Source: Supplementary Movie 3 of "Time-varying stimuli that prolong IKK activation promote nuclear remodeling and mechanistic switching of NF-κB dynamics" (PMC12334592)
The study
The authors grow human U2OS osteosarcoma cells in a two-inlet microfluidic chamber, use a robotic gravity pump to give timed pulses of the cytokine IL-1, and follow IKK and NF-κB signalling together in the same living cells.

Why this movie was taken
It shows cells given four 1.5-minute pulses of 10 ng/mL IL-1 with 5-minute gaps, the same total exposure as one 6-minute pulse. The cells are CRISPR-modified so that both reporters are made from their own genes. Left panel: EGFP-NEMO, the regulatory subunit of IKK; small spots near the plasma membrane report IKK recruited to cytokine receptor assemblies. Right panel: mCherry-RelA, an NF-κB subunit, whose distribution between cytoplasm and nucleus is the readout. Both panels show the same field in greyscale. 60x oil objective, one time point every 4 min, printed clock from 0 to 180 min. The exact time of the first pulse on this clock is not stated. No scale bar.

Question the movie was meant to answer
How do the EGFP-NEMO spots and the location of RelA change over time in each cell given this series of pulses, and do the cells behave alike?

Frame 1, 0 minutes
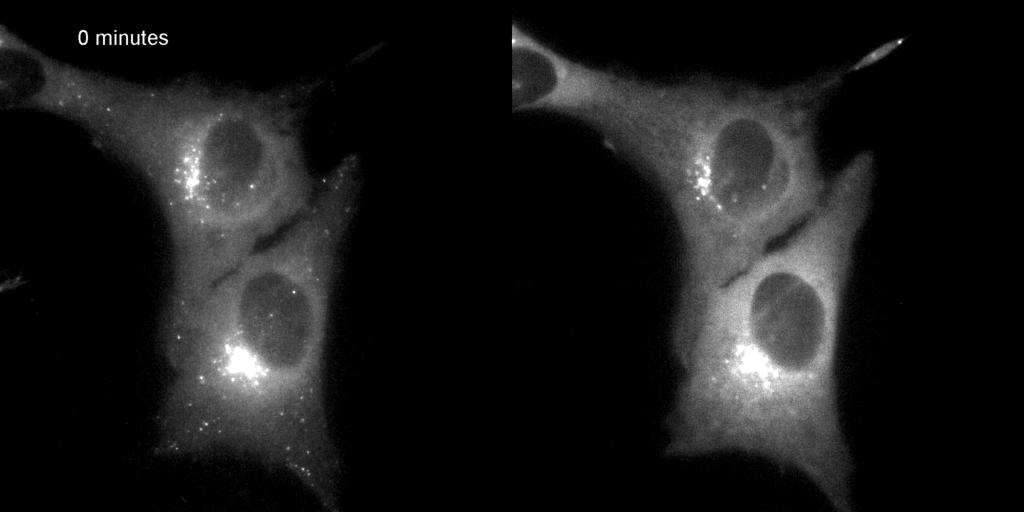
These U2OS cells are in the resting NF-κB state. RelA is held in the cytoplasm, so the nuclei of the two central cells, and of a third cut off at the field edge, are darker than the surrounding cytoplasm. From other work, IκB proteins mask RelA's nuclear localisation signal and favour its export. When IL-1 binds its receptor, MyD88, IRAKs and TRAF6 build ubiquitin chains that NEMO binds, concentrating IKK at the membrane as spots. IKK then marks IκBα for degradation and RelA enters the nucleus, where it induces IκBα and A20, which restrain the response. Splitting one 6-minute exposure into four short pulses asks whether cells sum the total dose or respond to its timing.

EGFP-NEMO is mostly diffuse in the cytoplasm, but small spots are already scattered toward the cell edges without clear RelA counterparts. With the first pulse untimed, these could be early receptor assemblies or pre-existing puncta; growth in number or brightness would favour the former. The dense cluster beside each central nucleus appears in both channels, so it is probably autofluorescent lysosomal material rather than IKK complexes. The lower cell has brighter cytoplasmic RelA than its upper neighbour, perhaps from higher expression or greater thickness, so each cell is best compared with its own start.

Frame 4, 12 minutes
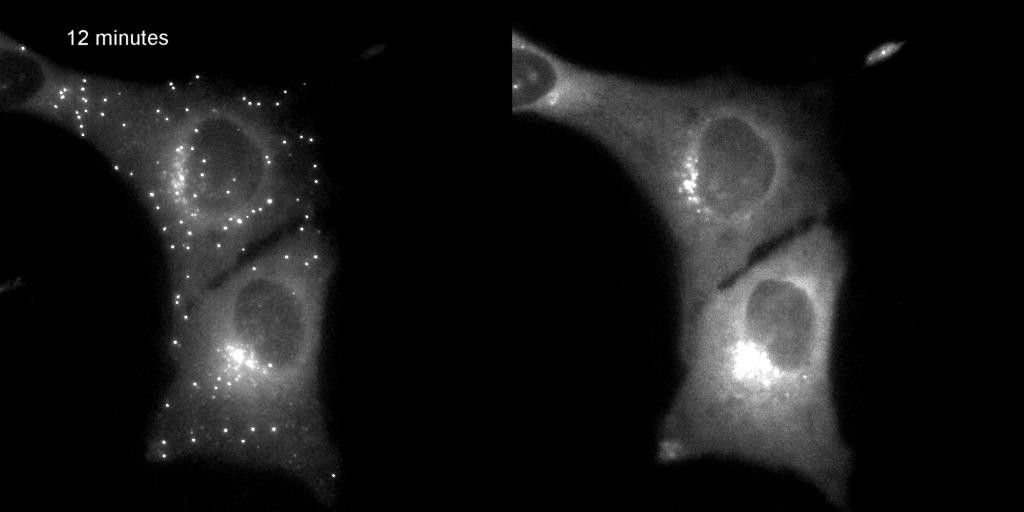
IKK is now being recruited to IL-1 receptor assemblies. EGFP-NEMO gains only a few edge spots by 8 minutes, then dozens of bright, discrete spots by 12. Their abrupt, near-synchronous appearance suggests that IL-1 arrived shortly before, probably in the first pulse or two, and that each assembly's ubiquitin chains quickly gathered many IKK complexes. Spots lying over the upper nucleus are probably on the membrane above or below it. The faint spots of 0 minutes fluctuate up to 8 minutes without becoming brighter, so they were probably pre-existing puncta, not early assemblies.

The upper cell forms clearly more spots than the lower, perhaps because it has more available receptors. RelA has barely begun to follow: both central nuclei have gained about a third in RelA signal by 12 minutes but are still below their cytoplasm. This lag fits the time needed to degrade IκBα and import RelA, though the upper nucleus also changed outline, making its early rise less certain.

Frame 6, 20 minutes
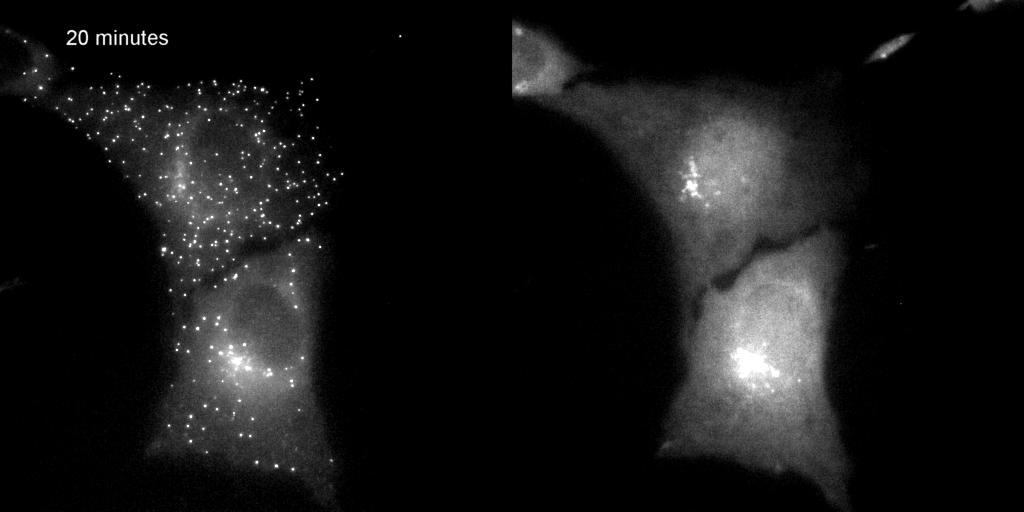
RelA is now entering the nucleus, so enough IKK has been activated to destroy much of the IκBα that held it back. In the upper cell the nucleus matches or slightly exceeds the cytoplasm by 16 minutes and clearly outshines it by 20, while the cytoplasm dims, as expected if existing RelA is relocating. The lower nucleus catches up with its cytoplasm by 16 minutes and only slightly exceeds it at 20. This later crossing mostly reflects a lower start: relative to its own beginning, nuclear RelA has risen about 2.2-fold in both cells. The cut-off cell's nucleus is still somewhat darker than its cytoplasm.

The upper cell also keeps adding EGFP-NEMO spots, reaching about two hundred, whereas the lower cell gains far fewer. The larger number of IKK assemblies has therefore not visibly sped RelA's nuclear rise, perhaps because both cells recruit more than enough IKK to degrade their IκBα. Continued recruitment fits later pulses engaging unused receptors, but 4-minute sampling cannot separate pulses. The upper cell's diffuse NEMO dims, perhaps through capture into spots, although its blurred nuclear edge suggests a focus shift that could exaggerate the dimming.

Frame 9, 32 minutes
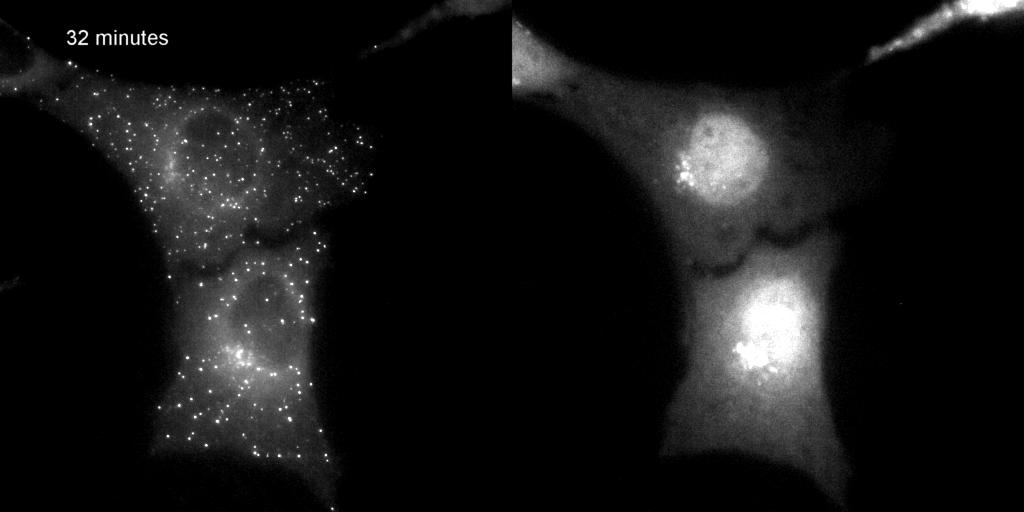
RelA is now concentrated in both central nuclei, so import outpaces export, as expected once most IκBα has been destroyed. The upper cell's nucleus brightens mainly by 28 minutes, then changes little, and its cytoplasm becomes dim. Small dark areas inside it are probably nucleoli, which contain little RelA. The lower nucleus clearly exceeds its cytoplasm by 24 minutes and is reaching display saturation at 32. Both nuclei have then gained about threefold over their own start along nearly the same course, so the cell with fewer IKK assemblies loads its nucleus just as fast, although saturation hides how far it would go. The cut-off cell also responds: its nucleus, still visible as a NEMO-poor area, now holds more RelA than its cytoplasm.

The upper cell's EGFP-NEMO spots peak in number at about 28 minutes, near 270, but have become much dimmer since 20, whereas the lower cell climbs to about a hundred and keeps them bright. The upper cell is probably still forming assemblies while each holds less IKK, because a limited NEMO pool is being shared, ubiquitin chains are being trimmed or receptors are being internalised. A focus shift, suggested by the sharper nucleus, may add to the dimming. RelA stays nuclear while these spots weaken, consistent with IκBα taking time to be remade.

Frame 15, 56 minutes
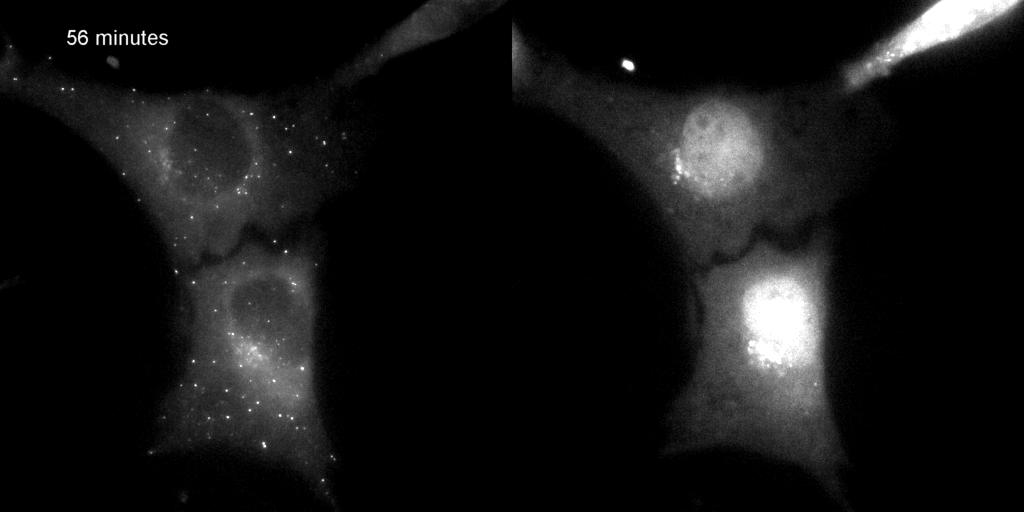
The cells are now dismantling their IKK assemblies while most RelA stays nuclear. The upper cell loses EGFP-NEMO spots steadily from 32 minutes and keeps only a few dozen by 56. The lower cell keeps many bright spots until about 44 minutes, then thins out too, so its assemblies shut down later. Because the loss continues while nuclear outlines stay sharp, focus alone is unlikely to explain it. The four pulses span 21 minutes, so a train begun by 12 minutes would be over by about 33; without new IL-1, loss of assemblies probably outpaces formation, through deubiquitination or receptor internalisation. Diffuse NEMO does not rise overall in either cell as spots disappear, so any IKK returned to the cytoplasm is not resolved here.

The upper nucleus has eased about 15% below its 32-36 minute plateau by 56, while whole-cell RelA falls by roughly half that, so bleaching and a little early export may both contribute. The lower remains saturated, hiding small changes. Resynthesised IκBα has therefore not yet cleared RelA, and the remaining spots may still sustain some IκBα degradation. The cut-off cell's nucleus outshines its cytoplasm from 36 minutes and is reduced to a sliver at the field edge by 56, so a third cell also ran the entry phase.

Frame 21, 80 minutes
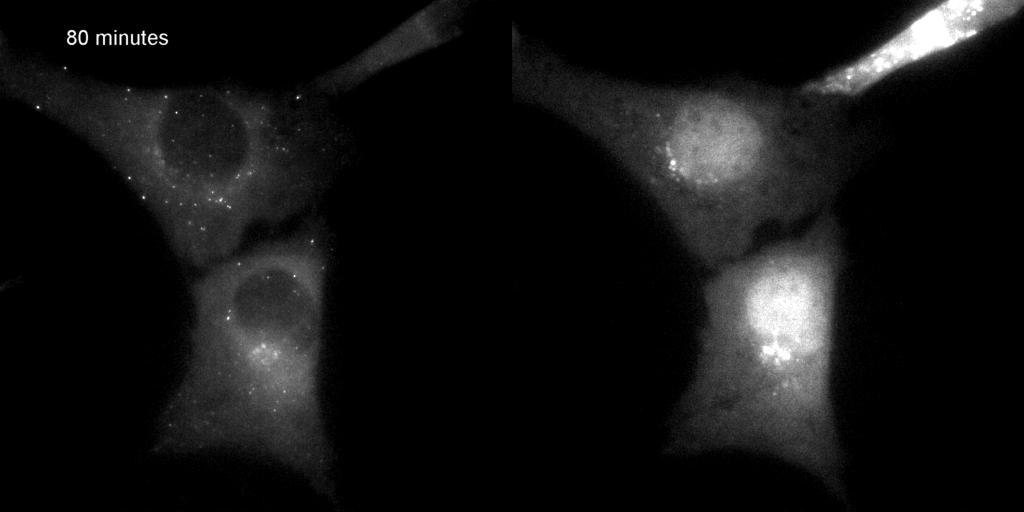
Both cells are starting to return RelA to the cytoplasm, so inhibition is beginning to outweigh the fading IKK signal. The lower nucleus falls gradually from saturation, revealing its internal texture by about 72 minutes, while the cytoplasm at its far end brightens slightly. The upper nucleus loses about another 15% from 56 minutes while its whole-cell RelA falls only about 4%, so bleaching alone does not explain the loss; its cytoplasm stays level rather than clearly rising. This nucleus also widens, so flattening could add to its dimming. From other work, newly made IκBα enters the nucleus, strips RelA from DNA and carries it out; that probably underlies this slow decline. Nuclear RelA still clearly exceeds cytoplasmic in both cells.

The lower cell loses most of its bright EGFP-NEMO spots, mainly between 56 and 72 minutes, and keeps few by 80. The upper cell retains a few dozen, mostly dim, so the cell that shut down later now has fewer assemblies. With little IKK still recruited, new IκBα should survive longer. The perinuclear clusters persist in both channels, supporting their reading as lysosomal material.

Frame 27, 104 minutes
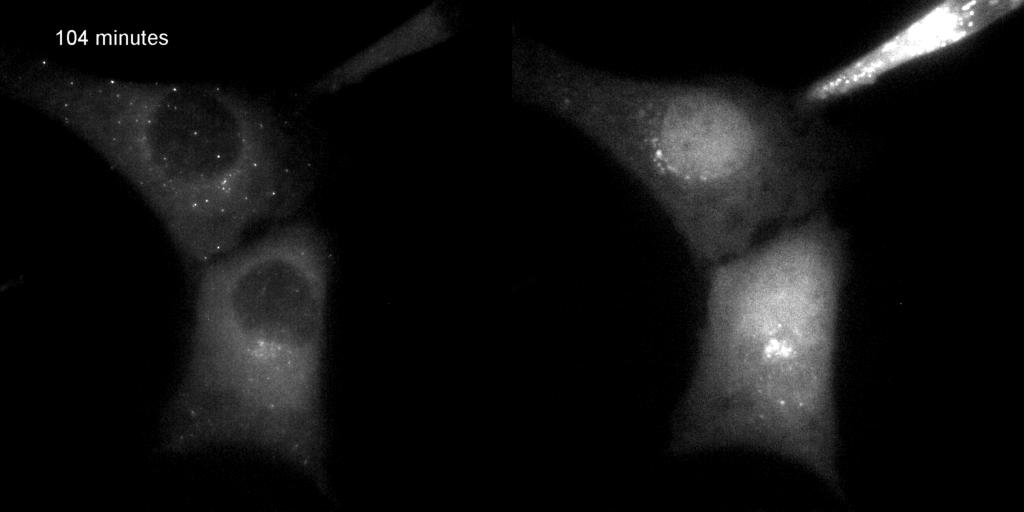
The two cells now diverge: the lower one steadily exports RelA, while the upper one keeps much of its RelA in the nucleus. The lower nucleus loses about a quarter of its signal from 80 minutes and its cytoplasm rises a little, so the boundary between them softens. It is not yet balanced: at 104 minutes the nuclear centre still holds about one and a half times the RelA signal of the cytoplasm beside it, whereas at rest it held about half. Its nucleus still has a clear outline in EGFP-NEMO, so defocus does not explain the fading RelA contrast. The upper nucleus dims only slightly and still clearly exceeds its cytoplasm.

The two nuclei loaded with RelA along much the same course, so the difference between the cells lies in shutdown rather than entry. The upper cell keeps a few dozen EGFP-NEMO spots without a sustained decline, whereas the lower has only a few, mostly faint ones. Residual IKK activity may keep destroying new IκBα in the upper cell, if those spots are still active. Alternatively, the lower cell may simply make more IκBα; these reporters cannot distinguish the two.

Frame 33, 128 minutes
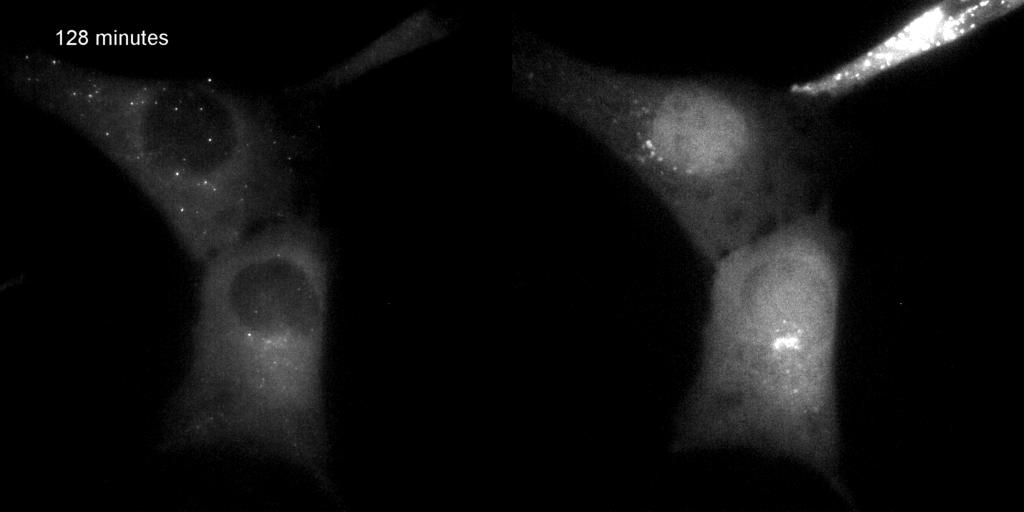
The lower cell continues to export RelA and its nuclear margin now reaches balance, while its neighbour still holds RelA in the nucleus. In the lower cell, the margin away from the cell edge becomes slightly darker than the adjacent cytoplasm from about 124-128 minutes. The centre still holds about 1.4 times the signal of the cytoplasm beside it, down from about 1.7 at 104, so nuclear excess is shrinking but not gone. The nucleus is probably thickest at its centre, which would make the last nuclear RelA most visible there. The adjacent cytoplasm stays almost level while the nucleus loses about a fifth, so bleaching or thinning alone does not explain the change. Newly made IκBα is probably recapturing this RelA.

The upper nucleus dims little and remains clearly brighter than its cytoplasm. This cell keeps a few dozen EGFP-NEMO spots whose number fluctuates without steady loss, while the lower cell has very few. That persistence still fits residual IKK activity slowing IκBα recovery, but the spots' activity remains untested. The same pulse train thus produced responses of clearly different duration.

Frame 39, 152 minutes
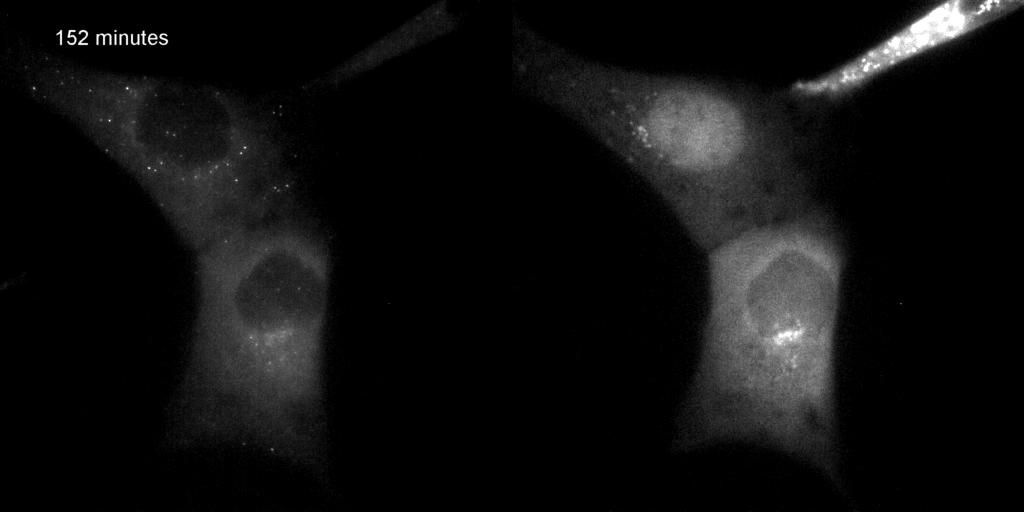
The lower cell has now cleared its nuclear RelA excess, whereas its neighbour remains in a prolonged response. In the lower cell the nuclear centre, still about 1.3 times the neighbouring cytoplasm at 136 minutes, reaches balance at about 148 and is slightly darker by 152. IκBα has probably recaptured much of the RelA, so export has outrun import, about two hours and twenty minutes after IKK assemblies appeared. Return to rest is not complete: nuclear RelA is about 0.9 of adjacent cytoplasm, against about half at 0 minutes, although EGFP-NEMO shows much the same nuclear exclusion at both times, so geometry is unlikely to explain the gap. The bright cytoplasmic crescent beside this nucleus also appears with EGFP-NEMO, so it probably marks thicker cytoplasm as the cell changes shape, not RelA gathering there. The nucleus is also slightly below cytoplasm away from the crescent.

The upper nucleus dims very little and still clearly exceeds its cytoplasm, which does not brighten, so further export is not evident. A few dozen shifting EGFP-NEMO spots persist there, against very few in the lower cell, still consistent with residual IKK signalling. The lower cell shows no second RelA entry.

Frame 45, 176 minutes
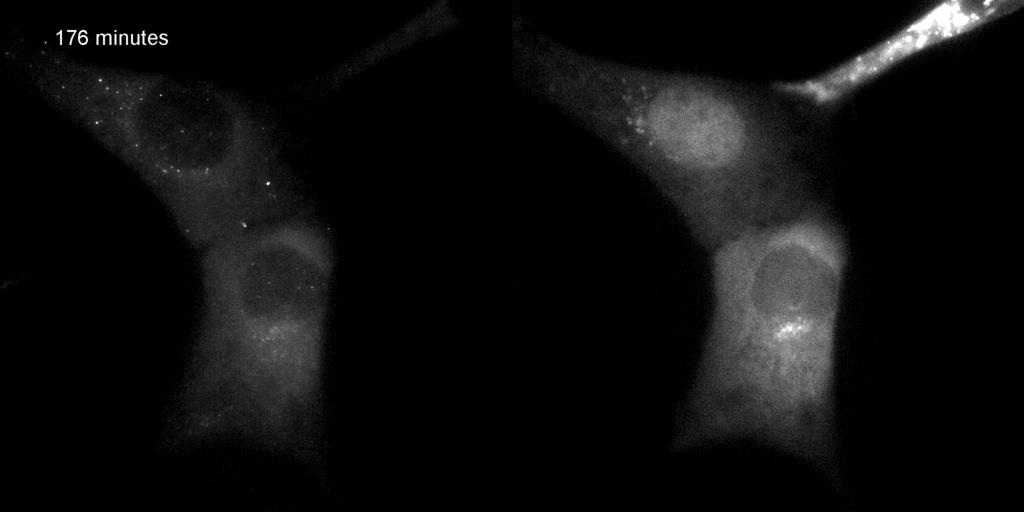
The two cells hold their separate states, so the divergence looks stable rather than a brief offset in timing. The lower cell keeps RelA slightly lower in its nucleus than in the cytoplasm that borders it through 176 minutes, at about 0.9 of that cytoplasm with little further change. RelA therefore has not returned to its starting exclusion; this may be a slow last phase of export or a new balance between import and export. With very few, faint EGFP-NEMO spots, the cell shows no second entry, so remade IκBα is probably holding RelA without renewed IKK activity.

The upper cell still concentrates RelA in its nucleus. That nucleus loses a little under a tenth of its signal from 152 minutes, but its cytoplasm does not brighten, so slow export cannot be told from bleaching or thickness changes. Its few dozen EGFP-NEMO spots change position and brightness, and a couple of bright ones stand out near the lower cell at 176 minutes. Continued recruitment by retained IL-1 receptor complexes could explain them, as could older assemblies moving into focus. Identical pulses thus produced one response that largely closed and one still open more than two and a half hours after IKK recruitment.

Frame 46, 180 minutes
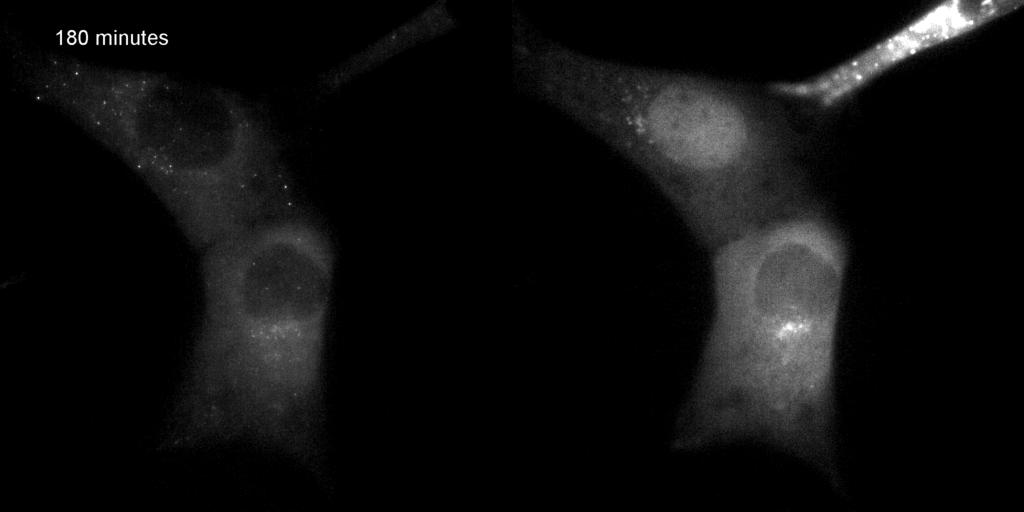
The two cells do not visibly change state over these last four minutes. The lower cell still keeps its nucleus slightly darker than the cytoplasm bordering it, and the upper cell still concentrates RelA in its nucleus. The upper cell's few dozen EGFP-NEMO spots again shift, and the bright pair seen near the lower cell at 176 minutes is no longer in place, while others appear nearby. These assemblies are therefore mobile or short-lived, but sampling every 4 minutes cannot separate movement from turnover.

Over the whole movie, both cells ran the same sequence: IKK recruitment, RelA entry, then loss of most spots. They differed in number of assemblies and in duration. RelA loaded both nuclei along much the same relative course, but the cell with more assemblies, and with more left late on, had not cleared it by 180 minutes, although its nucleus had lost about 40% of its peak signal. The other cell removed its nuclear excess without fully regaining its starting exclusion. Receptor number, residual IKK activity or IκBα resynthesis could each explain this. Two cells cannot show whether pulsing itself shaped the outcome.

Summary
IL-1 receptors build ubiquitin-rich assemblies that concentrate NEMO and its IKK (PMC9889916). Active IKK then triggers IκBα degradation, freeing RelA to enter the nucleus; this chemistry is known from other work. At 0 minutes both central cells hold RelA in the cytoplasm. EGFP-NEMO spots surge by 12 minutes, peaking near 270 in the upper cell at 28 and about a hundred in the lower at 32-36. RelA follows: both nuclei gain about 2.2-fold by 20 minutes and threefold by 32, and a third cell at the field edge also loads its nucleus. The upper cell loses most spots by 56 minutes; the lower follows later and keeps few by 80. RelA then leaves both nuclei, probably bound by newly made IκBα. The lower nucleus still holds about one and a half times its neighbouring cytoplasm at 104 minutes, reaches balance near 148 and settles at about 0.9, short of its starting half. The upper nucleus loses about 40% of its peak signal, partly through bleaching and widening, yet still exceeds its cytoplasm at 180, alongside a few dozen spots.

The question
The movie answers this clearly for two cells, and only partly for the population. EGFP-NEMO spots rise and fall in one broad wave, with no distinct wave per pulse (8–20, 28, 56 and 80 minutes). RelA enters both nuclei with the same relative time course (12–32 minutes), but they do not shut down alike. The upper cell forms more spots, keeps more of them late and retains nuclear RelA through 180 minutes; the lower clears its nuclear excess by 148–152. Saturation hides the lower nucleus's peak. Sampling every 4 minutes and the untimed first pulse prevent assigning spots to pulses. In the companion movie of one 6-minute pulse, bright spots are nearly gone by 84 minutes and no nucleus keeps excess RelA at 180, unlike the upper cell here; a few cells per condition cannot show that pulsing is the cause.

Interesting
First, early spot loss does not predict RelA clearance: the lower cell has more bright spots than the upper at 52–56 minutes, fewer by 72, and clears RelA sooner. Late residual spots or differing IκBα resynthesis could set duration. I am confident of the order, not the cause. Adding an IKK inhibitor after 80 minutes, with an IκBα reporter, would test this.

Second, spots in both cells are about equally bright at 20 minutes, but by 32 the upper cell's have dimmed while their number rose, and the lower cell's have not. Assemblies could share a limited NEMO pool, or mature later in the lower cell. Despite this, nuclear RelA rises equally fast in both, so IKK may exceed what IκBα degradation needs. Confidence is moderate, because focus affects brightness. Z-stacks with calibrated spot intensities, varying IL-1 dose and NEMO level, would distinguish these.

Third, the upper nucleus keeps its width until about 56 minutes, then widens by about a fifth by 180, mostly by 104. Flattening as the cell changes shape, or true swelling, could lower apparent RelA concentration and mimic slow export. The widening is clear, its cause and any link to IL-1 are not. Volumetric imaging with a DNA marker, in IL-1-treated and mock-pulsed cells, would resolve this.

